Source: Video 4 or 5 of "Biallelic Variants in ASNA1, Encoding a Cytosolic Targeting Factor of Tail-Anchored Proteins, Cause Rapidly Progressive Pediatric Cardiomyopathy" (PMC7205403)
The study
The authors study ASNA1, a cytosolic factor that delivers tail-anchored proteins to the endoplasmic reticulum membrane. They found variants in this gene in a family with childhood heart disease, and used CRISPR/Cas9 to make zebrafish carrying a 7-base deletion in asna1.

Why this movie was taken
It is part of the examination of the heart and circulation in living larvae. Two panels are shown side by side: left labelled control (exact genotype not given), right labelled asna1-/- (presumably homozygous for the deletion). It appears to be colour transmitted-light imaging; no fluorescent marker is mentioned, so the colours are probably natural. The text cites Videos 4 and 5 for larvae from 5 days post fertilisation; the exact age here is not stated. The view is probably the heart region, but no structure is labelled. The printed clock runs from 0.0 to 5.9 s over 84 frames. No scale bar is given.

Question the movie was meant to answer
How do heart movement and blood movement compare between control and asna1 mutant larvae?

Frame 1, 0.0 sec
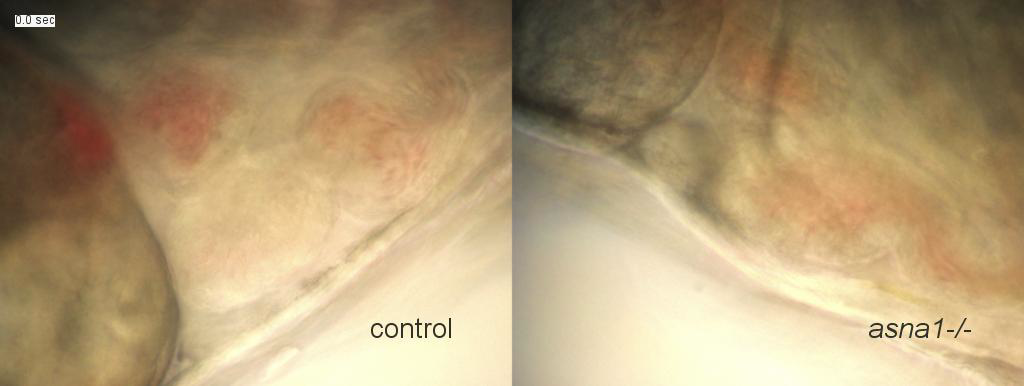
The system is the heart of a living zebrafish larva, a two-chambered pump working in series. Venous blood collects at the sinus venosus beside the yolk and enters the thin-walled atrium, which fills the muscular ventricle. The ventricle ejects through the elastic bulbus arteriosus toward the gill arches, and valves prevent backflow. Haemoglobin gives natural contrast, so colour reports where red cells are pooled and how densely.

Asna1 delivers tail-anchored proteins to the ER membrane. The movie tests whether a larva presumably lacking it can still contract its chambers rhythmically and drive blood through them.

In the control, blood lies in separate pools: a dense one against the rounded, probably yolk-filled mass, another just beyond it, probably at the venous inflow or atrium, and a third toward the opposite end. Between them, a large, pale area carries only a faint blush, perhaps a chamber holding little blood at this instant. In the mutant, blood is present too, but as a paler, more diffuse band along the ventral body wall, plus a small patch near the rounded mass. That could mean fewer red cells, but cardiac phase, depth or viewing angle could also explain it. Chamber identities are tentative, and a single frame cannot show beating or flow.

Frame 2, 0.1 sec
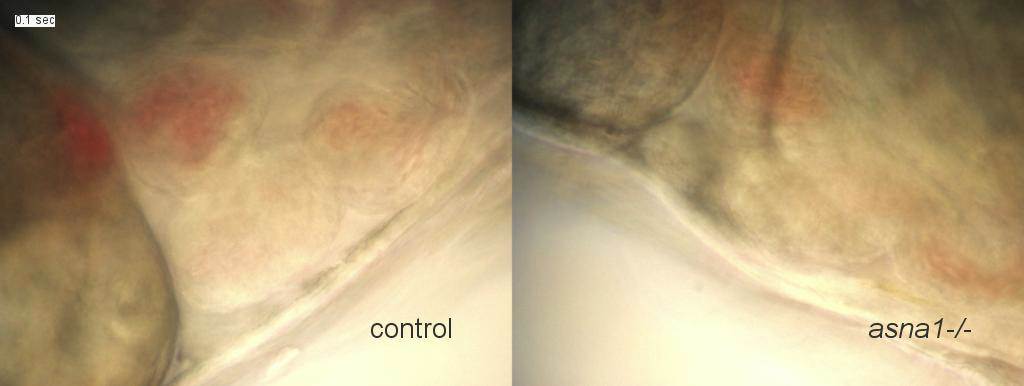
The mutant ventricle has probably just contracted: the broad blush of blood near the ventral wall largely clears within about 0.1 s, leaving red cells mainly at the end farthest from the yolk, likely the outflow. At the same time the patch beside the yolk grows denser, as expected of a relaxing atrium refilling from the veins while the ventricle empties. This reciprocal change suggests that the mutant heart still contracts and moves blood, and that the earlier diffuse band was probably a filled ventricle, so its spread reflected cardiac phase at least in part.

The control is probably at a slightly later phase. Its presumed atrium swells with blood next to the yolk, the large pale ventricle stays nearly empty, and the far pool shrinks, perhaps as the elastic bulbus recoils and passes blood toward the gill arches. The two hearts are out of phase, so their blood content cannot yet be compared, nor can rate or backflow be judged.

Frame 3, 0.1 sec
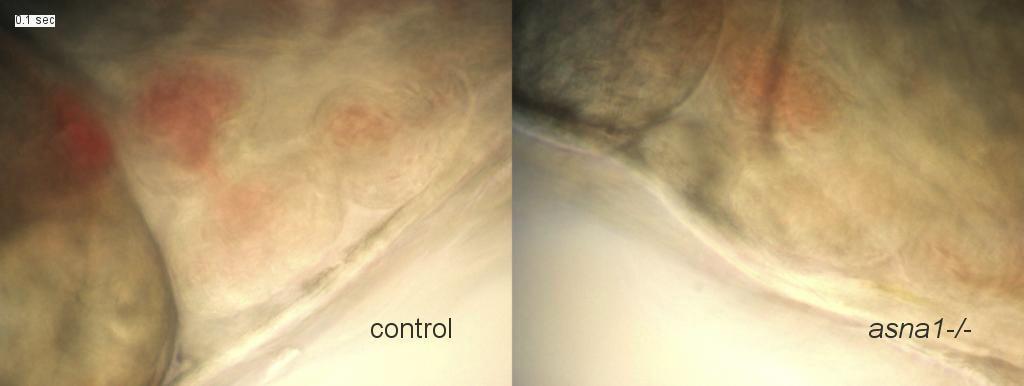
The control ventricle is starting to fill. Within about 0.07 s, a narrow stream of red cells leaves the pool beside the yolk and widens into a cloud inside the large chamber, which was almost bloodless a moment ago. The narrow neck is probably the atrioventricular canal with its valve open, which strengthens the earlier naming of the atrium and ventricle. The atrium still holds dense blood, so this is the start of transfer. Either the relaxing ventricle is drawing blood in or the atrium has begun to contract; in zebrafish larvae, atrial contraction usually supplies most of the filling.

The mutant appears to be at an earlier step. Its presumed outflow loses much of its remaining blood, as expected if the bulbus is draining toward the gill arches, while the atrium stays full and spreads slightly. No stream has yet entered its ventricle, but with the hearts out of phase, this does not indicate a filling defect.

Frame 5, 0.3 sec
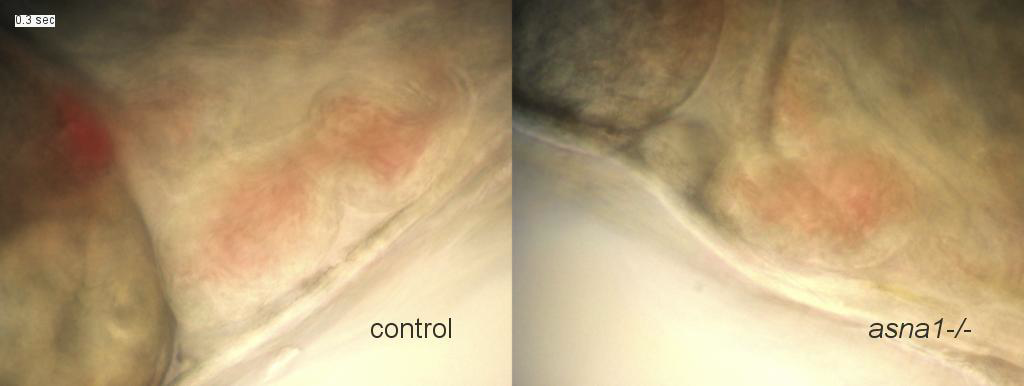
The control heart completes the transfer and moves into ventricular ejection. The atrium empties almost entirely within about 0.07 s, packing the ventricle with red cells. So rapid and full a clearance points to active atrial contraction rather than suction alone. The ventricle then begins to eject: its blood thins as a continuous column passes through a narrow neck into the far pool, which swells, supporting its identity as the bulbus with an open outflow valve. The relaxing atrium shows a first faint refill. The dense pool against the yolk is slightly thinned while the atrium discharges and fully dense again as the ventricle ejects, but it never empties. It is probably the venous inflow, a reservoir upstream of the atrium that is squeezed or shifted a little with each atrial beat.

The mutant follows one step later. Its atrium stays loaded, then discharges most of its blood into the ventricle, leaving a small remnant. Atrioventricular filling therefore works in this beat. The filled ventricle looks slightly paler than the control's, but optical depth could explain that, and ejection has yet to be seen.

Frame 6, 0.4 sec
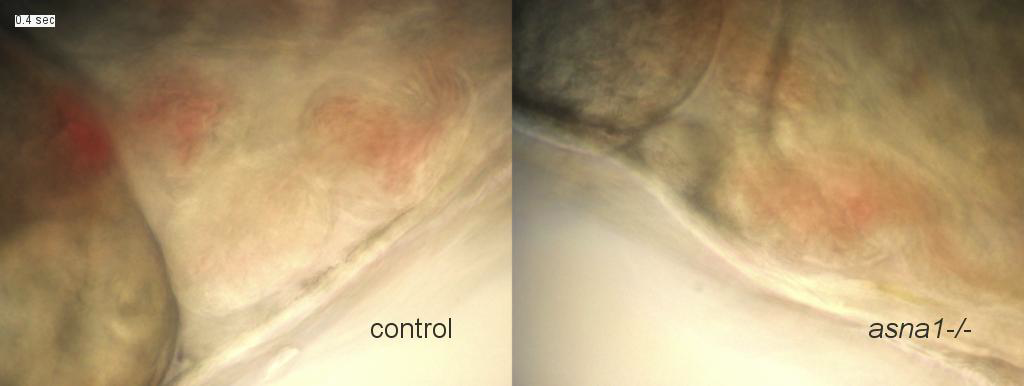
The control ventricle finishes ejecting. Nearly all its red cells leave within about 0.07 s, while the bulbus stays distended with blood inside its curved wall. That is how an elastic reservoir would take the stroke and then release it more gently to the gill arches. The atrium refills densely at the same time, and no blood is seen returning through the atrioventricular canal.

The mutant ventricle now starts to eject: its blood stretches into a band reaching toward the far, outflow end, and a blush spreads beside the yolk where the atrium is probably refilling. Much blood remains inside, but ejection is only beginning, so this is not evidence of weak contraction.

Both hearts now resemble their own first frame, so one cycle probably takes about 0.4 s, or roughly 150 beats per minute in each. With such coarse sampling, a modest rate difference could be missed, and more beats are needed to test regularity.

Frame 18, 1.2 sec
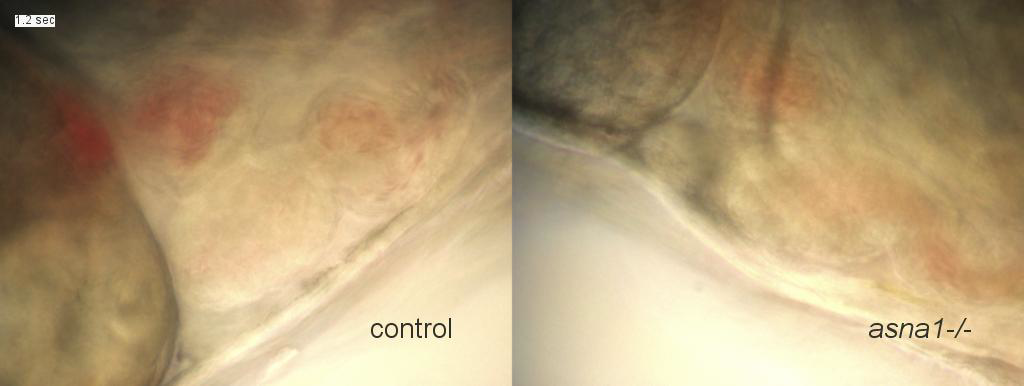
Both hearts keep beating through the same filling and ejection sequence, and the mutant's ejection is now visible. After atrial discharge packs its ventricle with red cells, the blood stretches into a continuous band toward the outflow. The ventricle then thins to a faint blush as the outflow fills and the atrium reloads, so the valves are probably opening in order. The remaining blush does not show incomplete emptying, because the mutant ventricle was nearly clear at the matching stage one beat earlier.

The control is a step ahead: its ventricle is empty, its bulbus is draining and its atrium is densely refilled. The mutant has lagged by about one frame since the first beats, and matching phases recur after about 0.8 s, probably two beats. This supports roughly 150 beats per minute in both, without an obvious mutant rhythm defect so far. No clear backflow appears, although brief regurgitation could fall between frames. The mutant's blood still looks paler at comparable filling, but optical depth remains a possible cause.

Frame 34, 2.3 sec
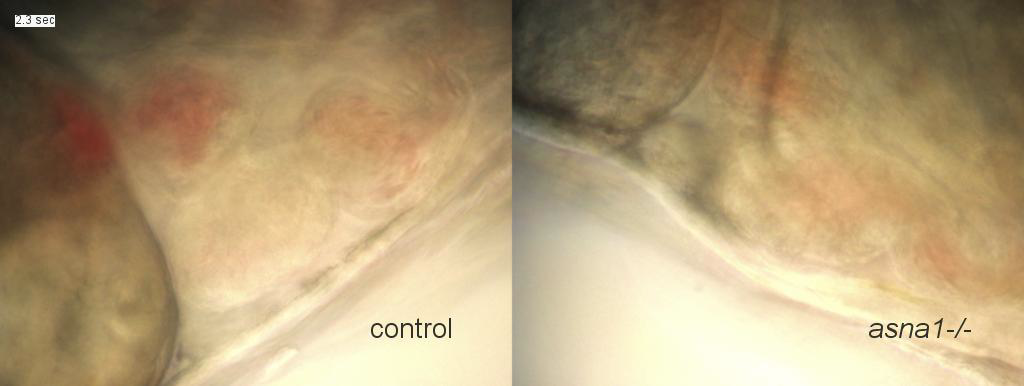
Both hearts complete about three more beats with no visible change in state. Every matching phase returns, and both have slipped slightly earlier in the cycle by a similar amount: the control bulbus is still more distended than at 1.2 s, and the mutant ventricle still holds some of the blood it is ejecting. Their rates are therefore nearly equal, about 150 to 155 beats per minute, with no dropped beat seen.

In this latest mutant beat, the atrium loads, empties almost completely into the ventricle over about two frames, and refills as the ventricle ejects toward the outflow. The control does the same about one frame earlier, so coupling between the chambers looks intact. Mutant muscle presumably still cycles calcium through its sarcoplasmic reticulum well enough for this; residual Asna1 from maternal supply or other insertion routes might help, but that is a guess. The mutant's paler ventricular blood persists, so phase alone cannot explain it, but depth and viewing angle still could.

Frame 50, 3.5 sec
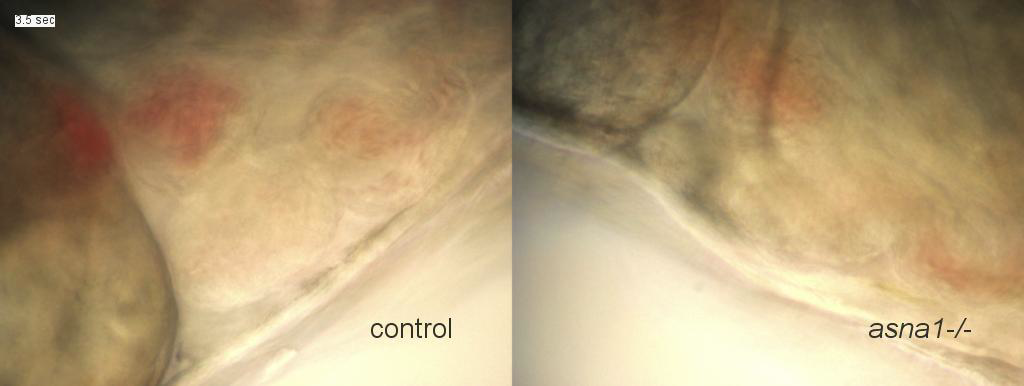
Both hearts go on pumping with no visible change in state. Their lag disappears in a single step just before 2.9 s: the mutant atrium, still filling in one frame, has mostly emptied in the next, a change that took two frames in the beats before. The mutant recording has probably skipped a frame there, and the control makes a similar jump just before 3.5 s, so neither jump shows a heart speeding up. Allowing for them, one cycle stays near 0.39 s, about 155 beats per minute in each.

The chance alignment gives the fairest comparison yet. At 3.3 s both ventricles reach peak filling together, as the control atrium empties fully and the mutant atrium leaves only a faint remnant. Both then eject a continuous column into the outflow and are almost clear by 3.5 s, with atria refilling and no visible backflow. Mutant valves and muscle therefore move blood forward in the right order at this resolution. Mutant ventricular blood still looks somewhat paler with phases matched, although its densest patch comes close to the control's, which leaves fewer red cells, depth or viewing angle as explanations.

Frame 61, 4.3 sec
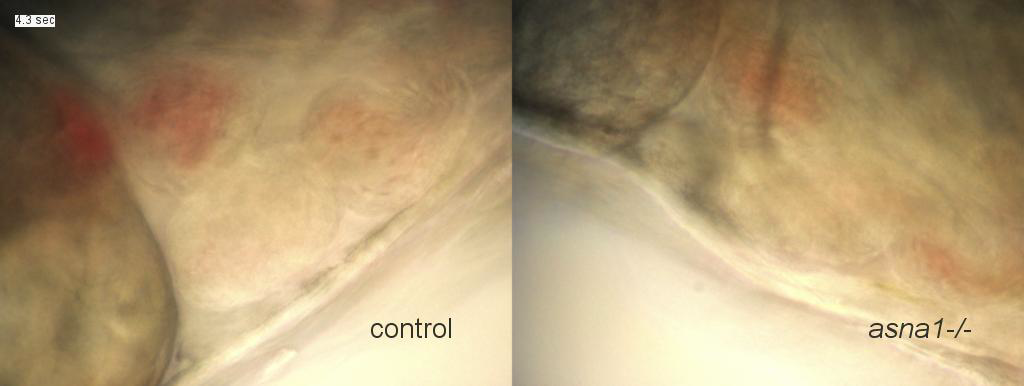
Both hearts keep pumping in a steady state, and the mutant again trails by about one frame, as in the early beats. The lag reopened in one step when the control recording jumped ahead just before 3.5 s, so its closing and reopening probably come from skipped frames rather than from one heart overtaking the other. In each larva, two beats now span about eleven frames, making one cycle about 0.39 s, or roughly 155 beats per minute, the same as in the first seconds.

The mutant atrium discharges nearly all its blood, leaving a faint remnant. Its ventricle fills, sends a column into the outflow and is almost clear two frames after peak filling, the same interval as in the control at this coarse sampling. Neither heart accumulates blood in the ventricle from beat to beat, which argues against gross contractile failure or large leaks, although small ones could be missed. The mutant's paler ventricular blood is also unchanged and still unexplained.

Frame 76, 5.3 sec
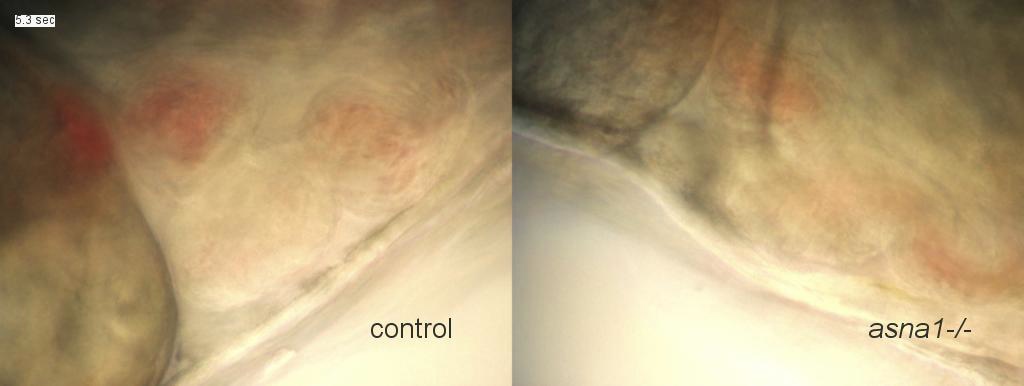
Both hearts stay in the same steady pumping state after nearly three more beats. The lag vanishes at 4.4 s when the mutant recording jumps by one frame, and returns at 5.0 s when the control recording does the same. Each jump comes about 1.5 s after that panel's earlier one, a regularity that points to skipped frames rather than to the pacemakers. Allowing for them, each cycle still lasts about 0.39 s, and both larvae are slightly earlier in their cycle than at 4.3 s: the control bulbus holds more of its stroke, and the mutant ventricle keeps a blush of blood still leaving.

The control ventricle fills and ejects within a few frames, but its bulbus takes about twice as long to drain as the ventricle takes to clear. This fits an elastic reservoir smoothing flow to the gill arches, the role described for the fish bulbus [PMC8596013]. The mutant outflow also retains blood after the ventricle fades, but it lies partly out of view, so its recoil cannot be compared. The mutant atrium empties almost completely. Its ventricle may clear slightly more slowly, over about 0.11 s against 0.09 s in the control, but its view differs and part of its outflow overlaps the chamber. Its paler blood persists, still unexplained.

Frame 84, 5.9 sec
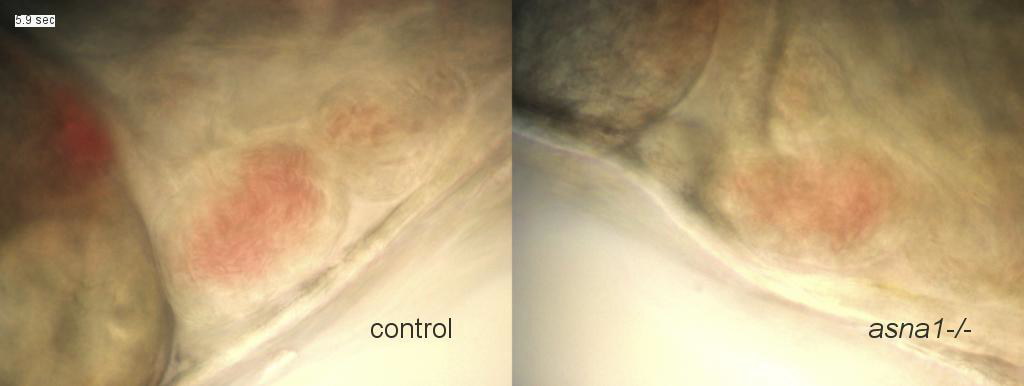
Both hearts have just finished atrial contraction, and both ventricles are packed with red cells just before ejection. In the beat before, the mutant ventricle reached this state about one frame after the control. This time both atria discharge in the last 0.07 s, the mutant's from a nearly full load. The lag has closed in one more step of about one frame, roughly 1.5 s after the mutant recording's previous jump, so another skipped frame explains it better than a shortened cycle. There is no sign of arrhythmia in either larva.

Across the movie, this mutant larva keeps atrium-to-ventricle coupling, rapid filling, near-complete clearing about two frames after peak filling, and forward flow without visible backflow, at a rate matching the control's. Coordinated pumping therefore persists, but the loss of visible red cells from a chamber does not measure how strongly its wall shortens, so weakened contraction remains possible. Its ventricular blood remains paler even at matched filling, perhaps from fewer red cells, greater depth or a different view. One larva of each type cannot exclude modest differences in stroke volume, rate or valve leakage.

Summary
The larval heart is a two-chambered pump in series. Venous blood enters the atrium, which contracts to fill the ventricle, and the ventricle ejects through the elastic bulbus arteriosus toward the gills. Haemoglobin makes this transfer visible, though chamber names here are inferred from the order of flow.

At 0.0 s the control atrium holds blood and its ventricle is nearly clear, while the mutant ventricle is still blood-filled and probably ejecting. By 0.3 s the control atrium has emptied and a column of blood joins its ventricle to the bulbus, and the mutant ventricle has refilled. At 1.2 and 4.3 s both atria are reloaded and both ventricles are pale. At 5.9 s both ventricles are full again.

Both hearts beat steadily, with a cycle of about 0.39 s or roughly 155 beats per minute by the printed clock. The control's yolk edge is displaced with every beat. From 2.9 s each panel occasionally jumps by one frame, about every 1.5 s, so the displayed beats crowd together and the lag between panels closes and reopens. These jumps are probably skipped frames. Neither heart visibly changed state.

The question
The movie answers partly. Both larvae pass blood from atrium to ventricle to outflow in regular order, at nearly equal rates and without visible backflow. Filled ventricles appear at 0.3 and 5.9 s, and largely cleared ones at 1.2 and 4.3 s. The mutant therefore shows no gross failure of beating or flow.

It does not show that contractility is normal. Loss of visible blood is not ejection fraction: the mutant's chamber walls are indistinct, its view differs, and there are only about five frames per beat. A moderate loss of contractility or stroke volume could be missed. In mice, deleting Asna1 from adult heart muscle leads to ventricular dilation and impaired function [PMC12694866], so weakness is a real possibility. With one larva each, mutation effects cannot be separated from individual variation.

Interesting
1. The mutant's filled ventricle is somewhat paler than the control's, by roughly a sixth over its denser parts, while its densest spot is similar. Fewer red cells or less haemoglobin could explain it, but so could depth and viewing angle. In the study's companion tail recording the labelled mutant's vessels look more densely filled than the control's, which argues against simple loss of red cells, although slower flow could pack cells there and it may not be the same larva. Confidence is low. Count red cells with gata1:DsRed or use o-dianisidine staining, in genotyped siblings mounted identically.

2. The control yolk edge shifts with each beat, giving way when the ventricle fills (0.3 and 5.9 s) and returning as it empties. The filling ventricle probably presses on the yolk. The coupling is clear; the force involved is unknown. High-speed tracking of ventricle and yolk edges would test it and might give an indirect measure of ventricular volume change.

3. Combining all beats, blood leaves the mutant ventricle a little more slowly, over about 0.11 s against 0.09 s in the control, although the rates match. That could mean weaker ejection, but overlap of the mutant's ventricle with its outflow could produce it too. Confidence is low. High-speed imaging of labelled heart muscle, measuring wall shortening in both genotypes from the same view, would test it.

